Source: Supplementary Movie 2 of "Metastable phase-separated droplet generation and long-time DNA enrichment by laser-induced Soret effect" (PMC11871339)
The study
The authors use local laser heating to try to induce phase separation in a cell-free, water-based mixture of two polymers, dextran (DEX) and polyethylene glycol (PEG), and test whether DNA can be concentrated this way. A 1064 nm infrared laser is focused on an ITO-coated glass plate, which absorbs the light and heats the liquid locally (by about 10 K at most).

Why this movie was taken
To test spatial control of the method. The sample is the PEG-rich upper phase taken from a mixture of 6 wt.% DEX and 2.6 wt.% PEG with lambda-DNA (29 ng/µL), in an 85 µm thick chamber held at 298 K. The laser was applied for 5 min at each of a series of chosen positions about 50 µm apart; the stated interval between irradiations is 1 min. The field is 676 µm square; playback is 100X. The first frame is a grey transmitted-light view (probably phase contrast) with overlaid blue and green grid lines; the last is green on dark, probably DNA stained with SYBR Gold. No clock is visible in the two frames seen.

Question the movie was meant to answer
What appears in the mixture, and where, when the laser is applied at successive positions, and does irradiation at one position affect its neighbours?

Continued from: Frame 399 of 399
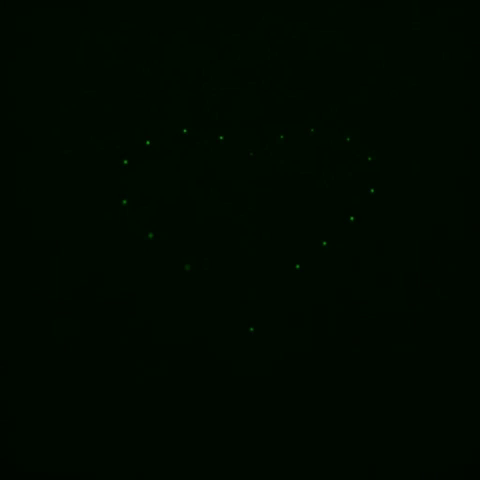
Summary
The system is a PEG-rich liquid holding minority dextran and lambda-DNA, close to demixing. Laser heating probably drives PEG outward, so dextran gathers in the warm spot and separates as a droplet, although warmth itself favours mixing; neither polymer is labelled, so this is inferred. Times are estimates from the first heating, taking one round of about 23 frames as the stated 6 min. The liquid starts without laser-made droplets. Each exposure first gives a coreless glow, then, after about a minute, a core that darkens quickly and widens more slowly to 8–10 µm. When heating stops the droplet turns sharp, about 6–8.5 µm across. There are four droplets by about 23 min (frame 94), eight by 48 min (frame 190), twelve by 72 min (frame 286) and seventeen by the end, near 101 min. Most then shrink to about 4–6 µm during the next round, probably as the PEG gradient relaxes, and go on shrinking more slowly. The final fluorescence view shows seventeen DNA-rich spots in a heart, so even the oldest droplet, then almost invisible in transmitted light, keeps some DNA after nearly 100 min.

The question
The movie clearly answers what appears and where: one compact droplet forms at each heated position, and nowhere else in view (frames 29, 94, 190 and 286). The last frame shows DNA, probably stained with SYBR Gold, concentrated at all seventeen sites.

It answers the neighbour question partly. Exposures about 50 µm away erase no droplet, cause no fusion and do not prevent new droplets from forming at a similar size. They probably do hasten the loss of the droplet just left behind. The ninth and tenth droplets, whose next exposures were about 110 and 275 µm away, lost only about a quarter of their volume in one round, whereas most droplets with a hot spot 40–60 µm away lost two-thirds or more. Competition for dextran or warming from the new hot spot could each cause this. Only two droplets had distant follow-ups, and the tenth was small to begin with.

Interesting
1. DNA signal does not simply follow age. The newest spot is broad and dim, middle-aged ones are compact and bright, and the oldest are faint. Total signal per spot follows a similar course, so density alone does not explain it: DNA may enter slowly, then escape as the droplet dissolves. Confidence is low, because there is one fluorescence view and focus matters. Integrated fluorescence through focus over time, in single droplets, would test it.

2. Shrinkage has a fast phase and a slow one, and the fast phase is missing in the two droplets with no close follow-up exposure. I am fairly confident of this, since specks in the same view do not fade as the droplets do, though sizes below about 3 µm are not resolved. The slow phase might reflect DNA holding the remnant together, or excess dextran leaving first; wetting of the glass could also contribute. Comparing isolated droplets with and without DNA, and labelling dextran, would separate these.

3. Fresh droplets reach a similar size in previously exposed and unexposed liquid. Heating probably limits size more than supply does. Confidence is moderate, because the hot spot blurs growing edges: in the study's closer view of one droplet in the same kind of sample, the apparent diameter falls from about 13 to 10–11 µm within seconds of switching the laser off, and tiny satellite droplets appear around it, as expected if cooling favours demixing. Varying laser power, duration and spacing, with isolated control droplets, would test this and the neighbour effect.

